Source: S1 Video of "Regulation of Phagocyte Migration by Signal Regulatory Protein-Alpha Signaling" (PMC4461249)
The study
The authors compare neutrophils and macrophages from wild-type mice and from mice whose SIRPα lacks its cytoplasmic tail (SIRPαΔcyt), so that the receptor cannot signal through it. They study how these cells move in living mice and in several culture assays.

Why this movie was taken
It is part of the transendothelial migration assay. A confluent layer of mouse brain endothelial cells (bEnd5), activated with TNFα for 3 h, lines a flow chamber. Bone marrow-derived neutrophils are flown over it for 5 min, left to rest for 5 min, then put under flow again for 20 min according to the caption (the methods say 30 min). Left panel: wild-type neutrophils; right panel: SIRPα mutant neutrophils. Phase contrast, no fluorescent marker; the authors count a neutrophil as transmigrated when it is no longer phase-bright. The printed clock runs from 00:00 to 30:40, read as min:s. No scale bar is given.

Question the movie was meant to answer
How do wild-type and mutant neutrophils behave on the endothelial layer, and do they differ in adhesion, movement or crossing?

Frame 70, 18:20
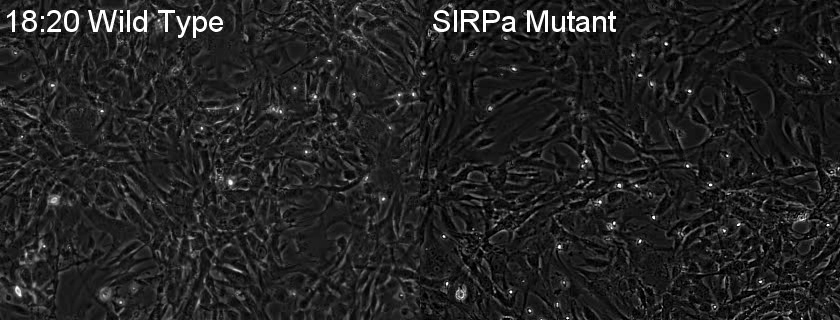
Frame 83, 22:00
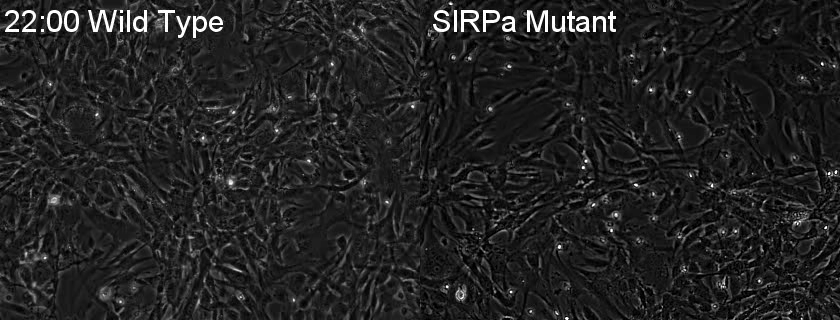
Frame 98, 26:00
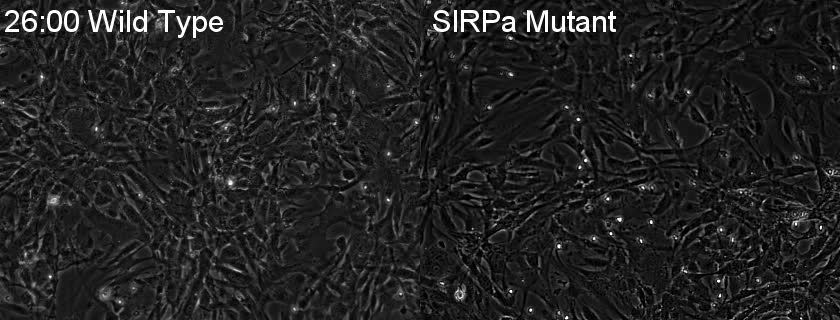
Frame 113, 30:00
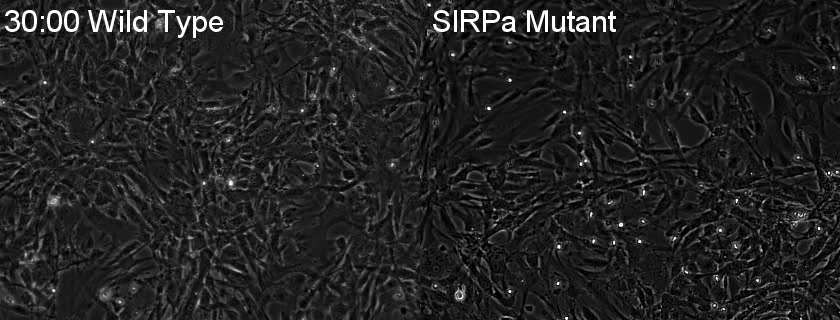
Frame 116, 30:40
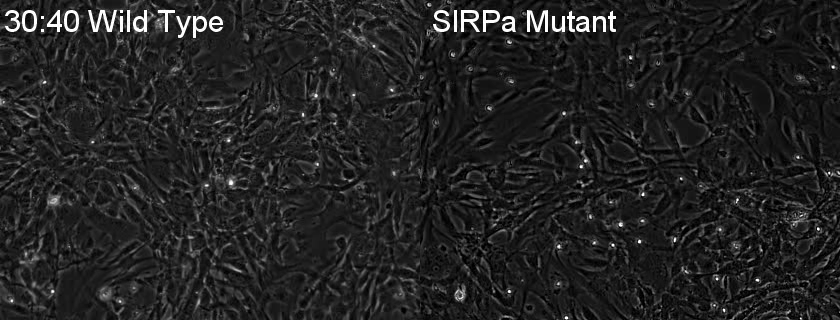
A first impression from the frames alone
A wild-type neutrophil darkens at an endothelial cell edge, that edge indents, then a bright cell appears on the other side. Seen: a bright neutrophil creeps to the edge of the teardrop-shaped area by 22:00 to 22:40. At 23:20 only a small dark-centred ring is there. From about 24:40 to 26:00 the formerly smooth teardrop looks notched or hooked. By 28:00 to 28:40 its outline is smooth again, and at 30:00 to 30:40 a small bright cell brightens at the opposite edge. Inference: the neutrophil passed into or under this endothelial cell, deformed it for a few minutes, then re-emerged or rounded up. The notes treat the loss near 23:20 as possible release, but an endothelial shape change at the same place would argue against that. Identity across the gap is not proven.

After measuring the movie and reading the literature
A neutrophil goes dark, moves, then brightens again
One wild-type neutrophil loses its bright look for about seven minutes at the edge of a blood-vessel cell, shifts a short way along that edge as a dark patch and turns bright again; in a small sample from this one movie, 14 of 16 neutrophils that dimmed and stayed in place brightened again, so dimming alone need not mean crossing.

A neutrophil looks bright in phase contrast while round and dark when it flattens or slips beneath the endothelial layer. The paper counts the change to dark as crossing. The images carry no depth, junction or nuclear label, so the key test, above or below the endothelium, cannot be run. I therefore separate what the cell looked like from where it was.

What is seen, in one wild-type cell: it crawls to the upper edge of a smooth pale teardrop and is bright through 22:40. It is a ring at 23:00 and dark from 23:20. The teardrop seems to have a bite taken from it. The cell brightens partly at 26:40 to 27:00, is dark again until 29:40, and a bright cell stands at the right end of the same edge from 30:00.

It is probably the same cell. The dark patch sits within about a pixel of the last bright position, moves right and ends where brightness returns. No bright cell lay within 40 pixels during the six preceding distinct frames. Against this, the patch is unmeasurable at one frame and weak at three others.

Bending of the endothelial edge is not supported. Away from the patch the outline moved less than half a pixel. That edge did move slightly more than its neighbours, and the measurement scatters by up to 0.75 pixel without local alignment, so a small local bend remains possible. The bite is most simply the neutrophil's own dark body.

How unusual is the return? I classed 23 isolated brightness losses with genotype hidden. Four cells vanished and three were unclear. Of the 16 that remained in place, 14 brightened again (4 of 6 wild type, 10 of 10 mutant) and 2 stayed dark. Many of the 14 were short or shallow; about five, including this cell, lasted some ten frames or more. The sample comes from one movie, leaves out 57 crowded or weak events and cannot compare genotypes. It does favour an ordinary cause, flattening and rounding, over a special path under this cell, and I lowered the reverse-crossing reading accordingly.

The paper, with every figure opened, does not mention such returns. It does not say how long a cell had to stay dark, so any effect on its counts is untested. Reverse crossing by mouse neutrophils is established in living vessels with depth imaging, and a monocyte study saw no reversal of a comparable switch. What remains is a modest case: in this movie, a brief look at darkness is not a safe sign of crossing.

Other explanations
1. Apical flattening with no crossing. For: reversible, partial brightening at f101-102, 14 of 16 comparable dimmings reverse. Against: long dark phase at a border, resembling wild-type cells that stayed dark (#8, #9) and the dark body at (388,202) from f112. About 0.5.
2. Partial diapedesis, then retraction. For: ring and dark stage at an edge, then rounding. Against: not resolvable. About 0.27.
3. Full passage under or through the cell and re-emergence. For: long dark phase with movement. Against: no depth data; brightens partly midway. About 0.18.
4. Loss to flow and unrelated late cell. For: patch weak at f102, f107, f112; 4 of 23 sampled losses did disappear. Against: patch travels to the re-brightening site, no bright cell approaches; capture between two 20 s frames not excluded. About 0.05.
5. True endothelial indentation beyond the cell body (can coexist with 1-3). For: small outline shifts and falling match. Against: under 0.5 px, near drift. About 0.15.
6. Focus, drift or duplicate frames. Against: stationary bright object steady at 224-241, duplicates removed. About 0.02.

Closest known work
Nearest opened: PMC8284598 (passages): mouse cremaster, reverse TEM defined as partial or full TEM, retraction and re-entry to the lumen; about 20% of events in aged, negligible in young IL-1β tissue. Same: mouse neutrophil, possible return. Differs: in vivo with confocal depth. Left as new: only a reversible phase-dark episode on TNF-activated bEnd5 in a flow assay, with depth unknown.
PMC7190919 (passages): reverse TEM 20-40% with LTB4 or ischaemia-reperfusion, under 5% with IL-1β; cites Buckley 2006, an in vitro reverse-migration model (not opened; by its title it narrows any claim of novelty).
PMC7888707 (passages): TNF-HUVEC flow assay scoring phase-bright to phase-dark; no reversal in passages read.
PMC12091226 (passages): monocytes on HUVEC, bright to dim nuclei, 'did not observe any reverse transitions'; different cell, static, nuclear label.
PMC8167051 (passages): neutrophils deform while crawling under HUVEC.
PMC8202084 (passages): subendothelial crawling under flow.
PMC3608600 (opened): no keyword match.

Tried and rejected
First tracker: many false candidates; two shown never went dark (mutant 489,108 and 580,166). Second, stricter sample: 80 bright-loss events, 23 isolated real drops kept, so 57 were not assessed, and the kept ones favour long-lived, isolated cells. Threshold is permissive (peak under 115 in 2 of 3 frames), so some of the 14 are only partial dimmings. Wild type 4 of 6 and mutant 10 of 10 re-brightened: too few and too selected to compare genotypes, and mutant sharpness falls through the movie (Laplacian about 49 to 30). One stay-dark cell (#8) was followed only 13 frames before the movie ended. Lost-to-flow judged unlikely; true indentation not supported.

